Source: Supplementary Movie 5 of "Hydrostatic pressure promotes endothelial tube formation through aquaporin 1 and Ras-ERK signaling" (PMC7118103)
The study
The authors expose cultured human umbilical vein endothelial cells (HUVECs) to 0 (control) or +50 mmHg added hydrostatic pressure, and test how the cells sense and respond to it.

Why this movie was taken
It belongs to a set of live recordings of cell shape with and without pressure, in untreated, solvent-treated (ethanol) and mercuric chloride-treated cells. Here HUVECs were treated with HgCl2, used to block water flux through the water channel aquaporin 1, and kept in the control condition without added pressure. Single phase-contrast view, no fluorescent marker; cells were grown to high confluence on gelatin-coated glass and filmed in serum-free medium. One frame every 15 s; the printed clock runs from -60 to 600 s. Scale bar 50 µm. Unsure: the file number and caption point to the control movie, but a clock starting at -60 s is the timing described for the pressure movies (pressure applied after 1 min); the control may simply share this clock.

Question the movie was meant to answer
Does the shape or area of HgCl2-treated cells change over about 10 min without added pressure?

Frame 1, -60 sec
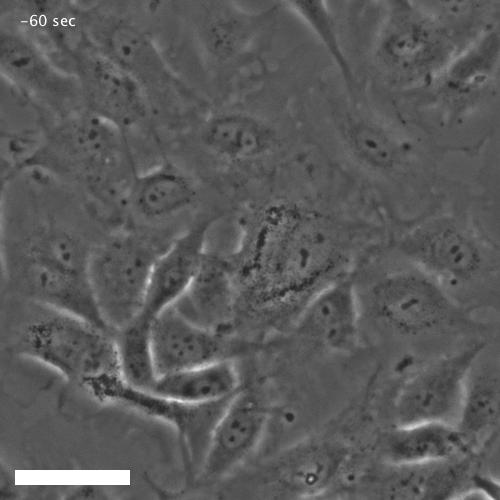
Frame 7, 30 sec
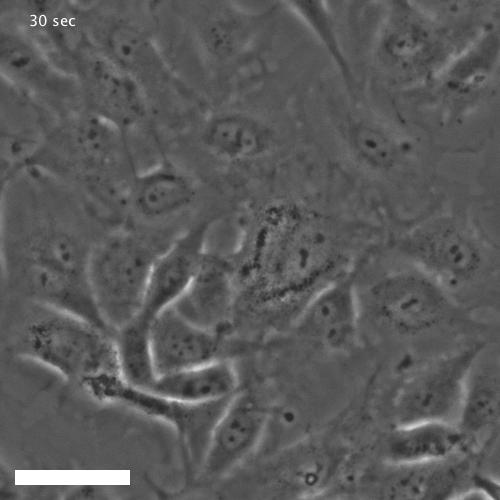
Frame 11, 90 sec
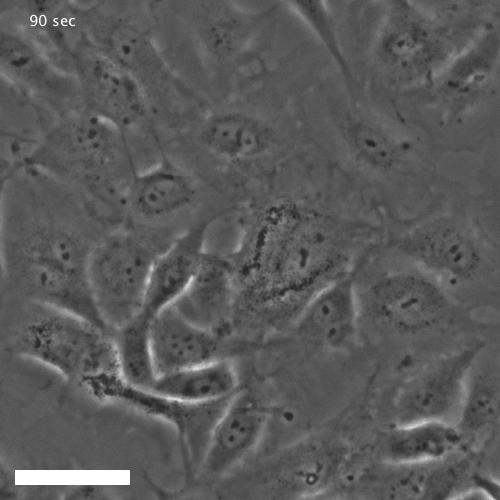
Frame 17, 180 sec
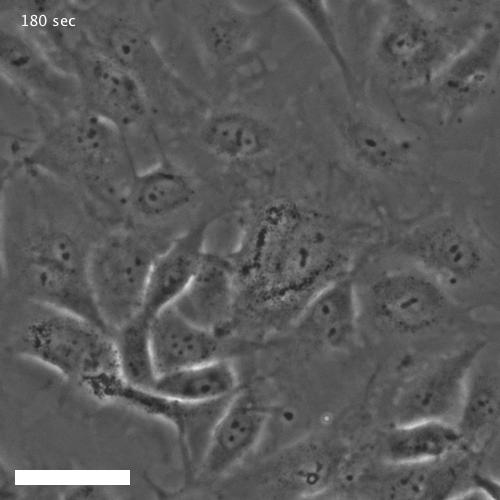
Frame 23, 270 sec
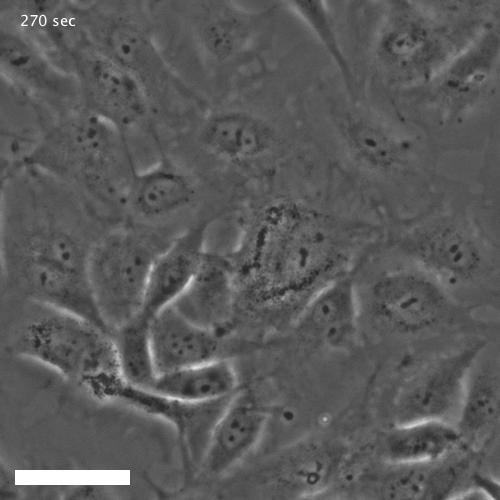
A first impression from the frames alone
HgCl2-treated cells are almost frozen: organelle movement and margin ruffling are nearly absent from the first frame. Granules keep their ring almost grain for grain for about 11 min, and the thin margins neither advance nor withdraw. The notes put the frame-to-frame change at several times less than in the paper's untreated and ethanol controls. Mercury reacts with many protein thiols, so motors, actin or ATP supply may be impaired as well as aquaporin 1. This matters for the study because a missing pressure response in mercury could reflect a stalled cytoskeleton rather than a blocked water channel. The stillness is already present at the start, so its onset lies before the recording.

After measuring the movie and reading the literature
Mercury-treated vessel cells stand almost still
In both movies of vessel-lining cells given mercuric chloride (one field each), cell edges and internal grains barely move for 11 minutes, unlike in all four movies without mercury; the drug may stop general cell movement rather than only block water channels, but that cause was not tested.

First, what is missing: ATP, viability, thiol rescue, filming through drug addition and AQP1 loss without mercury could not be tested. The stillness is seen; its cause is not.

Endothelial cells in a crowded sheet normally ruffle, slide and shuttle granules, and the paper's four movies without mercury show this. In 2 of 2 mercuric chloride movies they nearly stop. With drift removed, images ten minutes apart correlate at 0.94 and 0.92 with mercury, against 0.43-0.62 in 4 of 4 movies without it. Dark spots wander 13 to 23 times less, in squared displacement, at 7.5 minutes. Tiles of matched texture stay above 0.85 in 88% and 71% of cases with mercury and 0-3% without.

No frames repeat, debris moves, and artificial motion is detected. Some numbers cut the other way. The raw 15-second difference does not separate the groups: mercury plus pressure exceeds two movies without mercury. Tile ranges overlap, most spots are not followed to the end even in mercury, spots include nucleoli, and focus softening is mixed with slow real motion. There is one field per condition.

The stillness is present in the first minute, before pressure, and ethanol alone does not produce it. Cells are listed as having 15 minutes in 25 uM HgCl2. I favour broad thiol poisoning. Reduced MEK phosphorylation without pressure fits (Fig. 4d); retained ERK phosphorylation and an ordinary PKC profile argue against cells being globally inert (Fig. 4c, f). AQP1 loss as the cause is weaker: knockdown slows endothelial migration, whereas AQP1 loss speeds macrophages.

The paper reads missing contraction in mercury as support for water leaving through AQP1, yet also says pressure-induced contraction depends on actomyosin. If movement is stalled, contraction could fail with open channels. That weakens one line of evidence; it does not refute AQP1. The authors caution about inhibitor side effects.

Supp. Fig. 14b does not reveal the stillness. One example cell appears to come from this movie: its drawn outline changes while flow-advected area stays within 0.3%. One cell cannot explain a 15-cell plot, so tracing uncertainty is only suggested.

The nearest opened paper is PMC3616121: HgCl2 lowers filopodia in AQP9-expressing cells. What is left as new is near-arrest of interior and margins in HUVECs before pressure. Observation confirmed; interpretation partly supported; a new case of a known kind.

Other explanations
1. AQP1 block itself stills the cells, about 13%. For: AQP1 knockdown reduces endothelial migration and alters F-actin (PMC2701997). Against: those cells migrate less rather than stop; in resting macrophages AQP1 loss or 1 uM HgCl2 raises migration (PMC4342038). Not testable here.
2. Dead or chemically fixed cells: an extreme form of the leading explanation, about 20% and counted within it. For: spot motion is near the tracking floor. Against: no rounding or lysis seen; ERK phosphorylation retained in Hg control (Fig. 4c); the Supp. Fig. 12 caption reports no dye efflux or Ca2+ change in Hg cells. Viability not shown.
3. Field, density, passage or temperature difference, about 14%. For: only one field per condition. Against: both Hg fields agree, and four non-Hg fields agree with each other.
4. Recording artefact (frozen frames, focus, compression), about 3%. Against: no identical frames, debris moves, injected warps and area changes are recovered.

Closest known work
Nearest: PMC3616121 (opened). HEK-293 cells expressing AQP9, pre-treated 30 min with 10 or 100 uM HgCl2, drop from 0.16 to 0.10 and 0.05 filopodia per um, read as AQP9 block. Same: Hg at a similar dose reduces protrusions. Left as new: near-arrest of whole-field texture, spots and margins in flat HUVECs, before pressure.
PMC7118103 (source, opened): no contraction in Hg; arrest not described in passages read.
PMC4342038 (opened): 1 uM HgCl2, like AQP1 loss, raises macrophage migration; 25-fold lower dose, opposite direction.
PMC2701997 (opened): AQP1 knockdown in HMEC-1 reduces migration and alters F-actin; no mercury.
PMC10340331 (opened): mercurials as toxic AQP inhibitors that interfere with transport and enzyme systems; no motion measured.
PMC3600517 (abstract opening only): HgCl2 and viability in Jurkat cells.
Mercury as a broad thiol poison is established knowledge. No film of HgCl2-stilled endothelial cells was found in 9 searches, which match titles and abstracts only.

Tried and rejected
Repeated frames: none. Residual drift: local re-registration keeps the gap. Texture difference: matched tiles keep it, with overlapping tails. Insensitive measure: injected warps and areas are recovered. A few very active objects (rounded or dividing cells) driving the control values: medians over tiles and spots agree. Raw 15 s frame difference: failed to separate the groups, with Hg+pressure above two non-Hg movies. Pressure as cause: the unpressurised Hg movie is just as still. Withdrawn from my first draft: that blots bear on PKC phosphorylation; they show ERK and MEK, total protein and tubulin.

